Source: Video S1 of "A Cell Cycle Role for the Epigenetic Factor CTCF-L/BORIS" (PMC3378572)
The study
The authors ask where in the cell the DNA-binding zinc finger protein BORIS (CTCF-like) and its relative CTCF are found, and what BORIS does, using human skin, primary keratinocytes and cell lines.

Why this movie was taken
Primary keratinocytes are hard to transfect, so tagged BORIS was expressed in a human epithelial line (HEK293T according to the methods; the video caption does not name the cells). Live cells were transiently co-transfected with GFP-BORIS (BORIS fused to GFP, green) and Fibrillarin-Cherry (red; fibrillarin is a pre-rRNA processing protein used as a nucleolar marker). Four labelled panels: top left WHITE (transmitted light), top right FIBRILLARIN-CHERRY, bottom left GFP-BORIS, bottom right MERGE of green and red. The printed clock, 'Acq. Time', gives hours after transfection and runs from 10.0 to 22.9 hours. Frame interval and scale are not given; many frames in the file are repeats.

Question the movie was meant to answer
Where in living cells is GFP-BORIS found over time, and how does its distribution compare with that of Fibrillarin-Cherry?

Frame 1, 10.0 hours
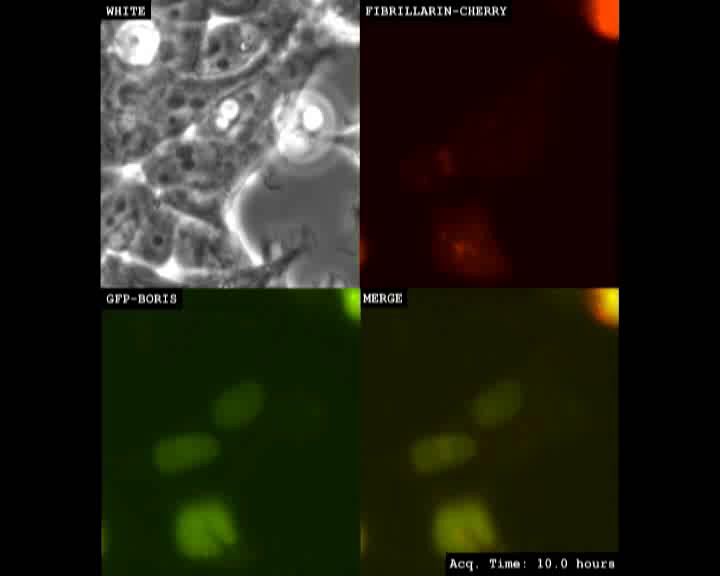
These are human epithelial cells, probably HEK293T, packed into an epithelial-like sheet with a cell-free gap beside it. Phase contrast shows nucleoli as dense dark bodies inside the paler nuclei. Nucleoli form around active ribosomal RNA genes. There, RNA polymerase I makes pre-rRNA and fibrillarin, concentrated in the dense fibrillar component, methylates and helps process it. BORIS shares its DNA-binding zinc fingers with CTCF, so it could bind chromatin, gather in nucleoli, or do both. The two tagged proteins, made from transfected plasmids, test which compartment BORIS occupies as it accumulates.

At 10 hours, expression is still early and uneven from cell to cell, as expected when cells take up different plasmid doses. GFP-BORIS has already been imported into three nuclei, filling them fairly evenly with little in the cytoplasm. The strongest expresser has a darker cleft, perhaps a nuclear fold or a region that excludes the protein. Fibrillarin-Cherry is fainter: two of these cells show small foci, probably nucleoli, over a diffuse haze, while the third has almost none. GFP-BORIS shows no clear enrichment at those foci yet. A very bright body at the field edge carries both signals, probably a rounded, heavily expressing or dying cell.

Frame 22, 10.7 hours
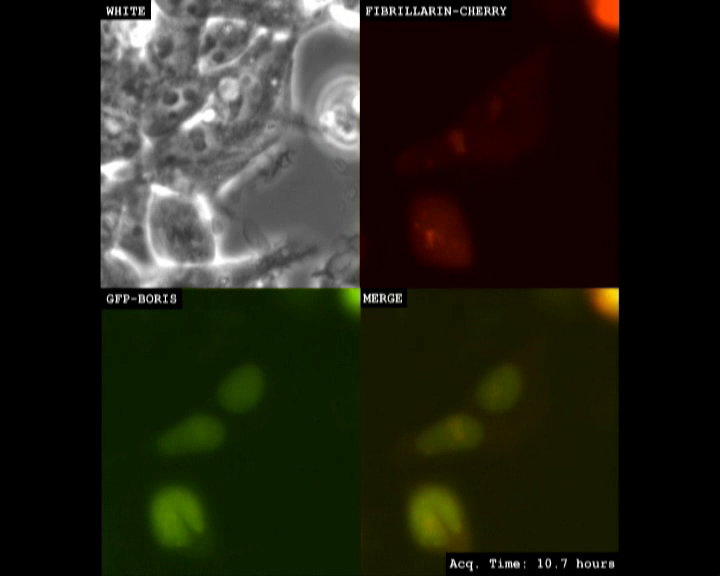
The transfected cells are still building up Fibrillarin-Cherry. The upper cell, almost blank at 10 hours, now shows a tagged cell body and a faint focus inside its nucleus, probably a nucleolus. The other two keep their brighter foci. Much of the Cherry signal also spreads beyond the nuclei, probably new fibrillarin not yet imported or assembled, or overexpressed beyond what nucleoli can hold. GFP-BORIS, by contrast, stays concentrated in the nuclei without clear enrichment at the foci, so its import and retention seem efficient while nucleolar accumulation is not yet evident.

The strongest expresser's cleft travels with its nucleus and becomes sharper, favouring a stable fold or excluding structure over a passing dark patch. This cell also becomes more compact, with brighter phase borders, suggesting that it is thickening and partly retracting from its neighbours. Its nucleus still holds BORIS, so this is not evidence of mitosis. Meanwhile the sheet's free edge straightens, then flattens into the gap, probably by actin-driven spreading.

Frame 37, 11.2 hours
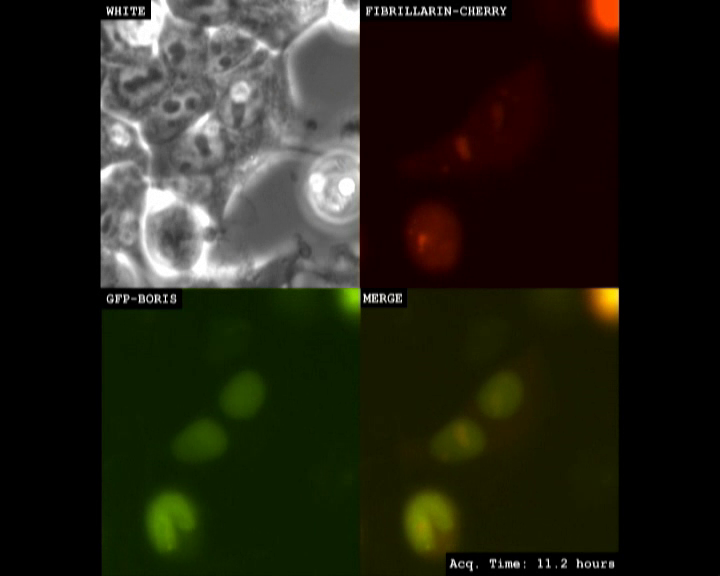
The nucleoli of the two weaker expressers are now easier to identify: their Fibrillarin-Cherry foci have become more compact and coincide with phase-dense bodies, which supports the earlier reading. The tag is probably assembling into the pre-rRNA processing machinery there. GFP-BORIS still fills these nuclei almost evenly across the nucleoli, neither clearly excluded nor enriched. A fourth nucleus above them begins to show faint BORIS, as expected if plasmid expression starts at different times.

The strongest expresser rounds up, its wide phase halo showing a thicker, less spread cell, and its nuclear cleft opens into a wedge. Diffuse Cherry continues through the wedge while the nucleolar focus lies outside it, favouring a cytoplasm-filled indentation over a nucleolus excluding BORIS. Early mitotic rounding or stress remains possible, but BORIS still outlines a nucleus.

The sheet's free edge loses its ruffles and bows inward, so its earlier spreading has given way to retraction, probably under actomyosin tension.

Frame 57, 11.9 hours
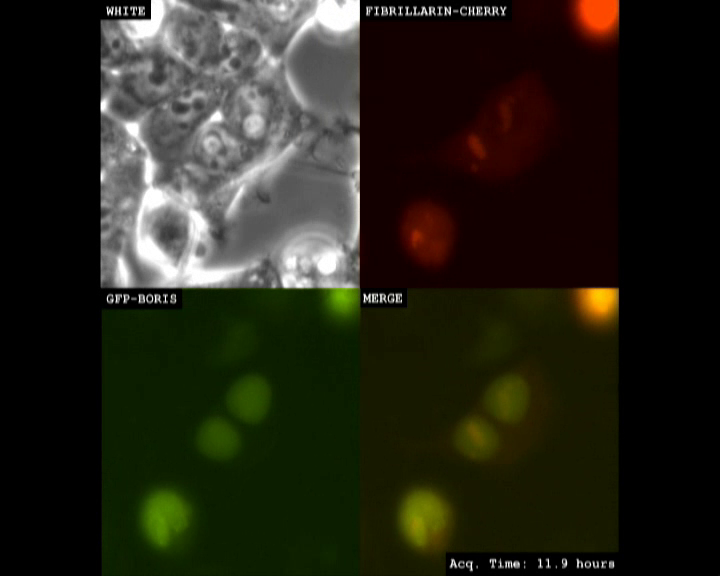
The two weaker BORIS-positive nuclei draw together while a single continuous Fibrillarin-Cherry haze shortens around them, its tapered end withdrawing. With no clear border between them and similar tag levels, they may share one binucleate cell rather than belong to two cells, as I assumed earlier. The lower nucleus becomes rounder, probably because cytoskeletal stretch on it eases as that end retracts. A phase-bright vacuole-like body shifts across the upper nucleus without leaving a hole in BORIS, so it probably lies above or below it. Fibrillarin stays in discrete nucleoli, while BORIS remains spread through both nuclei without clear nucleolar enrichment.

The strongest expresser's nuclear cleft narrows and partly fills, consistent with a reversible indentation, though nuclear rotation could also hide it. The cell remains rounded but BORIS still marks an intact-looking nucleus, weakening the mitosis explanation. The sheet's bowed edge straightens and small ruffles return, suggesting renewed protrusion against edge tension.

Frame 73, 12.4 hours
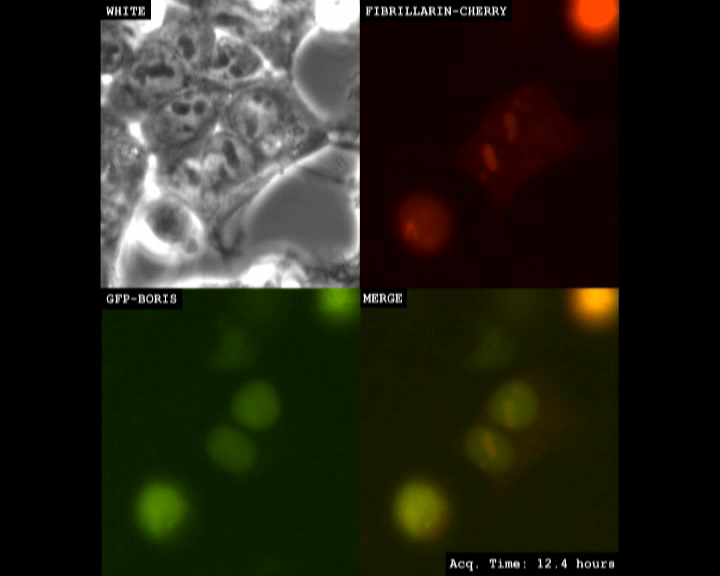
The nucleoli of the paired nuclei are now clearly exposed as two phase-bright, vacuole-like bodies, one over each nucleus, slide toward the nuclear margins. That supports their lying above or below the nuclei. The uncovered dense, elongated nucleoli match the Fibrillarin-Cherry foci, yet GFP-BORIS still fills both nuclei evenly. Rising fibrillarin in nucleoli therefore has not been accompanied by visible BORIS enrichment there.

The shared Cherry-filled cell body draws out into two corners, one along a process bridging the gap, while the free edge between them becomes a smooth concave arc. Actomyosin tension between adhesion sites probably shapes it, so the earlier ruffling did not become sustained advance.

In the strongest expresser, BORIS now fills the nucleus without a clear cleft, consistent with closure or rotation, though defocus could hide it. A nearby unlabelled cell gathers dense material into a bar, possibly chromosomes aligning for mitosis, although merging nucleoli could look similar.

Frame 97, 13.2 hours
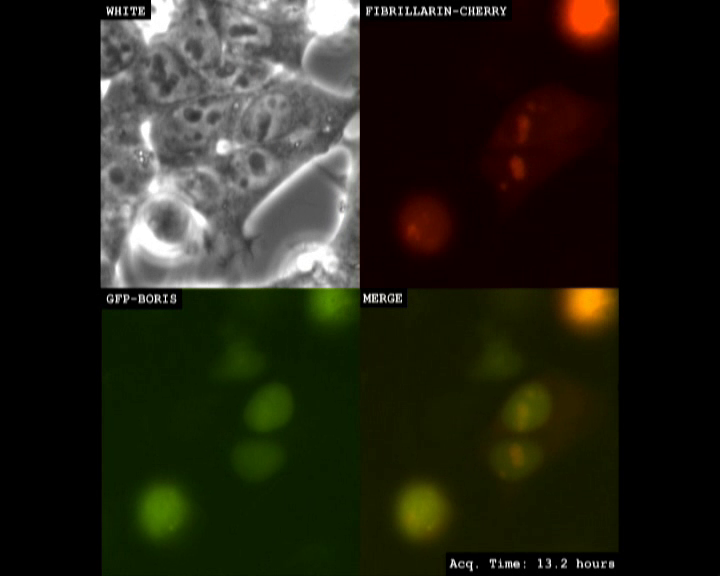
The sheet resumes spreading into the gaps. Its concave free edge straightens and moves outward, and the cell bridge between the two gaps broadens, so protrusion and adhesion are probably outpacing actomyosin tension. The paired nuclei move toward this edge and the lower one turns and flattens sideways, presumably as the cytoskeleton repositions it within the spreading cytoplasm. A faint dark line now crosses the Fibrillarin-Cherry haze between them, reopening the possibility of two closely apposed, perhaps sister, cells rather than one binucleate cell.

The lower nucleolus changes from elongated to more compact in both phase and Cherry, with a small satellite focus beside it; rotation or remodelling could explain this. GFP-BORIS stays even across that nucleus, which dims slightly. In the upper nucleus, BORIS over the main nucleolus now lies roughly a tenth above what the surrounding nucleoplasm predicts, too little to see clearly but perhaps the start of enrichment. The faint fourth nucleus gains a little BORIS, while the rounded strongest expresser changes little.

The dense bar in the unlabelled cell becomes irregular lobes within a nucleus that still looks intact, so it was probably nucleolar material rather than aligned chromosomes, as I suggested earlier.

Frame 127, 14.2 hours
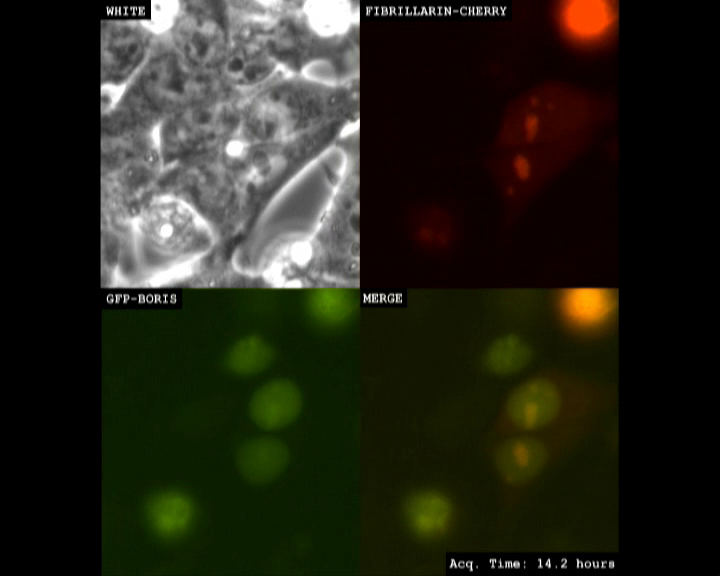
The strongest expresser probably dies by losing plasma-membrane integrity. Between 13.5 and 13.7 hours its thick, phase-bright body abruptly collapses into a thin-looking, granular remnant with a bright vacuole-like body, as expected if cytoplasm leaks out. Diffuse Fibrillarin-Cherry drops in the same step and does not recover, leaving only faint foci. GFP-BORIS dims less and stays in the nucleus, now patchy, with one of its brightest patches over these foci. Part of it is therefore probably held in nucleoli and the rest by chromatin or other nuclear structure, while unassembled fibrillarin was soluble. Respreading could remove the phase halo but would not readily explain such sudden Cherry loss. The earlier rounding therefore now looks more like stress than mitosis.

The fourth nucleus brightens and resolves small BORIS-rich patches, perhaps nucleoli, though better focus may contribute and matching Cherry is barely detectable. The upper paired nucleus shows a slight BORIS rise over its main nucleolus, extending the trace at 13.2 hours; its lower partner remains even. Neighbouring cells continue spreading, narrowing both gaps.

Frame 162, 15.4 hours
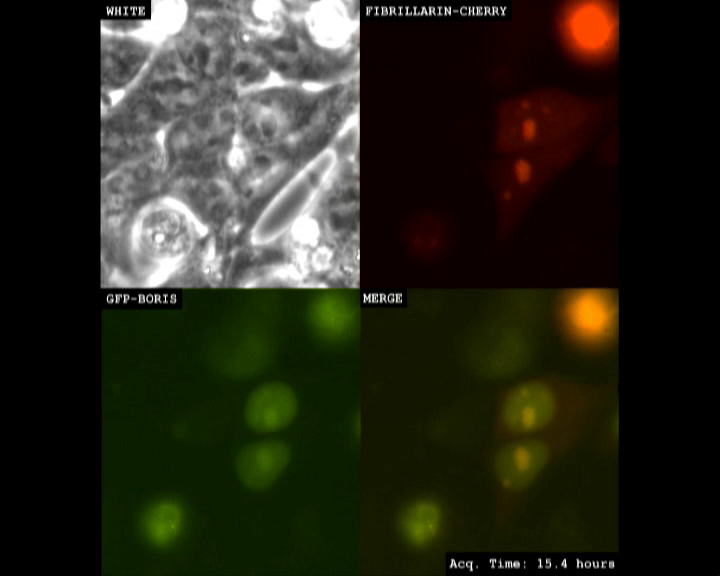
GFP-BORIS now accumulates in the nucleoli of both paired nuclei. A modest BORIS peak, about 1.3 times the surrounding nucleoplasm, overlies each main Fibrillarin-Cherry body: it strengthens in the upper nucleus and appears in the lower between about 14.7 and 15.1 hours. BORIS still fills the nucleoplasm, so it occupies both compartments. Cherry at these nucleoli rises only by about a fifth while the upper BORIS peak roughly doubles and the lower one emerges, making bleed-through an unlikely cause. BORIS perhaps binds ribosomal DNA or nucleolar partners as its level rises; in other work it binds the RNA polymerase I factor UBF directly through its zinc fingers (PMC2993708). A thinner or refocused nucleus could also sharpen the contrast. A clearer dark line through the Cherry haze favours two adjoining cells.

The fourth nucleus loses its outline after 15.0 hours, leaving a broader, dim BORIS haze while its neighbours stay sharp. Nuclear-envelope breakdown could release BORIS, but the cell may simply have lifted out of focus; no clear chromosomes settle this.

The probably dead cell still retains BORIS in its nucleus, supporting structural binding, while its Cherry fades further. Living neighbours spread around this remnant and squeeze the adjacent gap into a narrow lens.

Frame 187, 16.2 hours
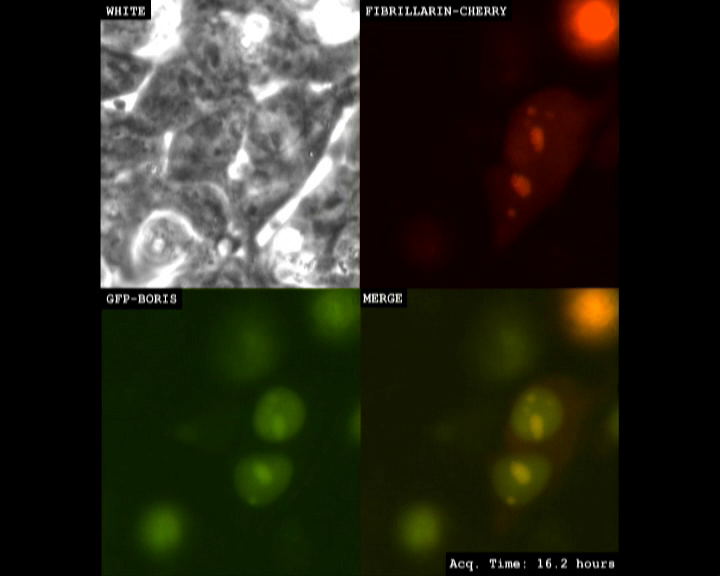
BORIS now accumulates more clearly in the nucleoli of the paired nuclei, supporting real enrichment. Its peaks sharpen over the main Fibrillarin-Cherry bodies and begin to mark the lower nucleus's satellite focus, while BORIS still fills the nucleoplasm. The match persists as the nucleoli tilt and shift, so BORIS is probably held by ribosomal DNA or nucleolar partners, although this overlap cannot tell which.

The neighbouring cells close most of the lens-shaped gap. Thin processes reach across it by 15.7 hours; between 15.9 and 16.0 hours its margins abruptly come together, leaving a narrow phase-bright cleft. Opposing lamellipodia probably met and began forming contacts, though contraction could help.

The fourth nucleus remains a dim BORIS haze without visible chromosomes, which makes defocus likelier than nuclear-envelope breakdown. The probably dead cell's BORIS also loses its patchiness, but its outline blurs too, so redistribution cannot be inferred.

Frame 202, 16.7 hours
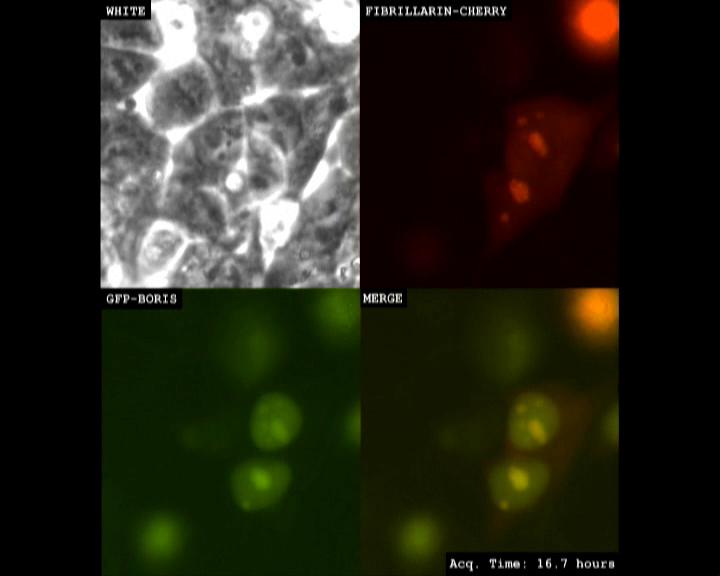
BORIS continues to build up in the nucleoli of the paired nuclei, most clearly in the lower one. There its peak brightens and becomes more compact over the main Fibrillarin-Cherry body, and the satellite focus remains marked. In the upper nucleus, the BORIS peak tilts together with the nucleolus, again favouring retention within that structure, while much BORIS remains nucleoplasmic. Cherry changes little, so BORIS accumulation does not simply follow new fibrillarin.

An unlabelled neighbour above them pulls in its margins between 16.4 and 16.7 hours, becoming compact and phase-bright at its edge. Cortical actomyosin contraction probably drives this; mitotic rounding or stress could start it, but no chromosomes can be identified. Borders also sharpen across the sheet, so refocusing may contribute.

Beside the narrowing gap, a blebby phase-bright unlabelled cell draws into a tapered body, perhaps a dying cell squeezed by neighbours. The probably dead BORIS-expressing remnant also becomes smaller and more angular while retaining nuclear BORIS; crowding could deform it passively.

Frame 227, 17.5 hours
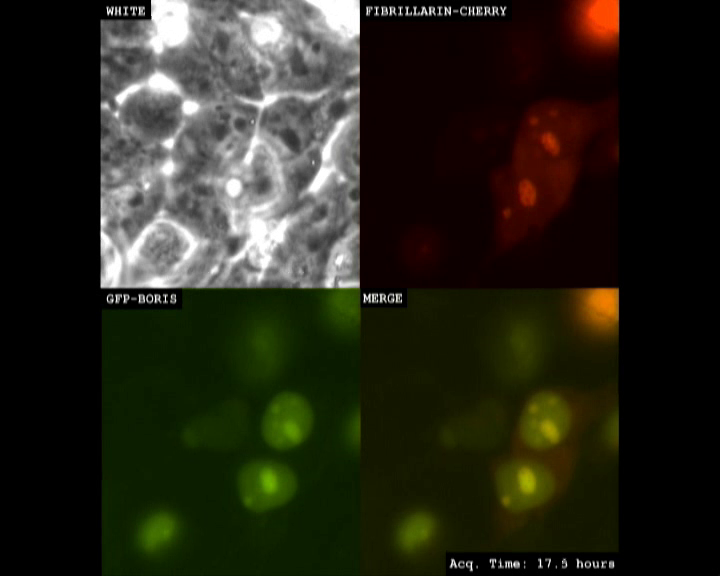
GFP-BORIS keeps accumulating in the nucleoli of the paired nuclei, while much remains nucleoplasmic. Its main peaks strengthen, and the upper nucleus's small Fibrillarin-Cherry foci now show BORIS more clearly, so enrichment extends beyond the largest nucleoli. Within those, fibrillarin looks lumpier, with dimmer centres, whereas BORIS stays more continuous. It perhaps also occupies regions outside the fibrillarin-rich dense fibrillar component, though sharper focus could reveal this. A neighbour beside them gains faint BORIS and Cherry, consistent with late plasmid expression.

The compact unlabelled cell rounds further, shrinking its footprint. Dark internal streaks appear briefly, making mitotic rounding plausible, but no clear chromosome plate or division follows. The blebby cell swells at 16.9 hours, then collapses into granular fragments by 17.0, supporting death; neighbours crowd around them.

The sharply bordered outline around the probably dead BORIS expresser widens again, and its nucleus regains a bright patch, perhaps by refocusing. Yet that nucleus does not enlarge and its Cherry stays at the low level left after the collapse, while both tags rise in the paired cells. That favours a dead remnant pulled on by its neighbours over a recovering cell.

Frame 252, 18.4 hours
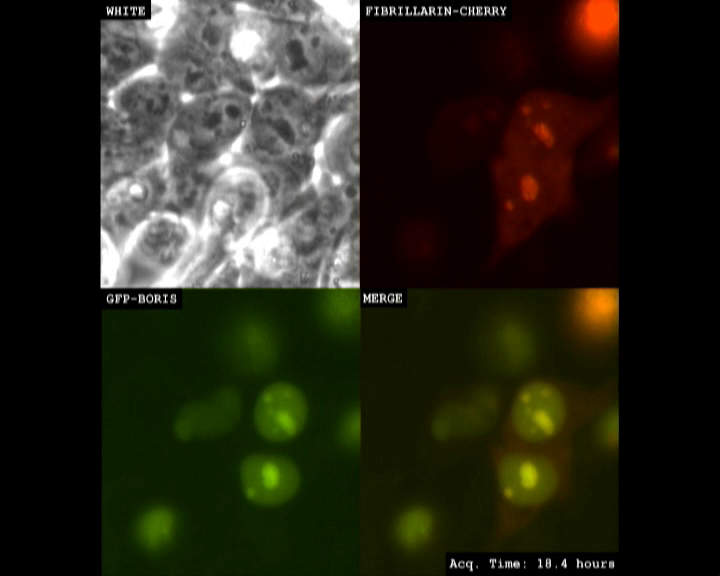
BORIS is now plainly held in nucleoli of every size in the paired nuclei. The upper nucleus's small Fibrillarin-Cherry foci and the lower one's satellite each carry a sharper BORIS spot, beside persistently strong main peaks, while much BORIS stays nucleoplasmic. In the late-expressing neighbour, BORIS rises and faint Cherry foci emerge over its two phase-dense nucleoli, yet BORIS shows no clear enrichment there. Its brightest BORIS patch instead lies near a phase-pale body, perhaps a nuclear inclusion or lobe. As in the paired nuclei earlier, nucleolar fibrillarin precedes visible BORIS enrichment. BORIS level alone is unlikely to set this delay, because the strongest early expresser held more nuclear BORIS at 10 hours without a clear nucleolar peak; time since expression began may matter more.

The compact unlabelled cell loses much of its halo and shows dark nucleolus-like bodies again without dividing, making my mitotic suggestion less likely. A rounded, apparently unlabelled cell overlapping the lower nucleus shifts away without carrying that nucleus along. Phase-bright space opens behind it by 18.2 hours, then neighbours largely close it by 18.4, probably by spreading. The collapsed BORIS expresser keeps a sharp border but regains no Cherry, so a dead remnant remains the likelier reading.

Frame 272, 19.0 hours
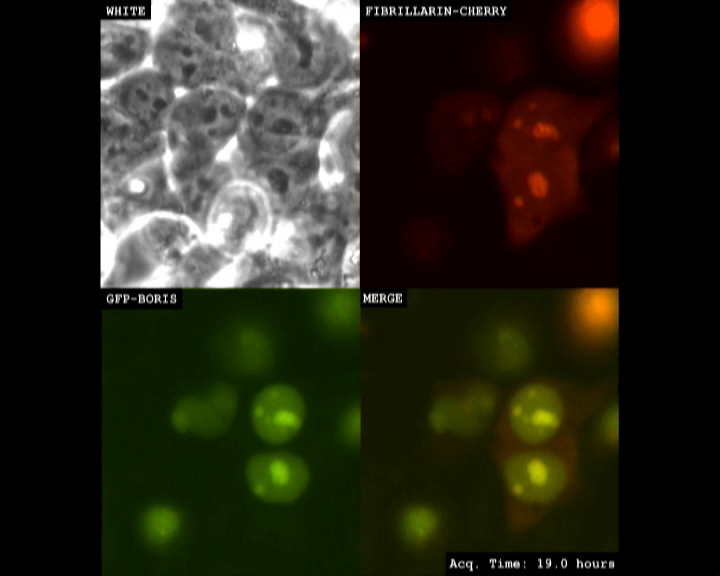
BORIS stays locked to the nucleoli as the upper paired nucleus turns, so it is probably retained by nucleolar structure. The elongated main nucleolus swings from oblique to nearly transverse while the small Fibrillarin-Cherry foci move around the nucleus in the same sense, and their BORIS spots follow. This coordinated movement favours whole-nucleus rotation, probably driven by cytoskeletal forces, over independent nucleolar remodelling. The two cells begin to differ: BORIS in the upper main nucleolus climbs from about 1.6 to 1.8 times the nucleoplasm, while the lower one holds near twofold. A nucleoplasmic pool remains in both.

The lower cell withdraws its tapered Cherry-filled tail into a blunt end, probably by loss of adhesion and actomyosin contraction. Its nucleus shifts and widens as the overlapping rounded cell moves off, exposing the dense nucleolus. A small phase-bright gap opens above that rounded cell by 18.7 hours and persists, suggesting that junctional pulling briefly outpaces spreading.

The late expresser's nucleus broadens and its Cherry-filled body becomes clearer, yet BORIS still does not concentrate over its faint fibrillarin foci, so its nucleolar enrichment still lags.

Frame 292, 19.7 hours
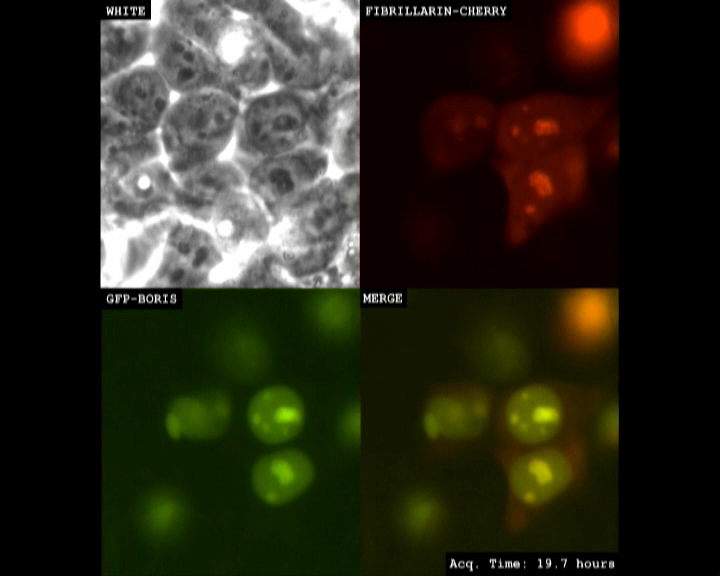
BORIS remains attached to the nucleoli as the lower paired nucleus turns: its satellite Fibrillarin-Cherry focus swings from the side to beneath the main nucleolus, and the BORIS spot follows. Retention by nucleolar structure therefore explains both nuclei well. Yet the lower main nucleolus now starts to lose BORIS: its excess over the nucleoplasm falls by about a sixth while fibrillarin there keeps rising, whereas the upper one gains about a quarter. The upper nucleus's small BORIS spots sharpen and its main nucleolus shows a paler centre in phase, perhaps a nucleolar cavity, though refocusing may expose both. A distinct border now divides the Cherry-filled cytoplasm, strongly favouring two adjoining cells over one binucleate cell.

The late expresser gains Cherry throughout its body. Its brightest BORIS patch condenses at the nuclear margin without a matching fibrillarin focus, so it is more likely a nuclear lobe or micronucleus than a nucleolus.

The rounded neighbour loses its double halo from 19.2 hours and flattens, probably respreading as its adhesions re-form. An unlabelled cell with dense nucleoli moves in beside the probably dead expresser, whose BORIS blurs and dims, perhaps because crowding lifts its nucleus out of focus.

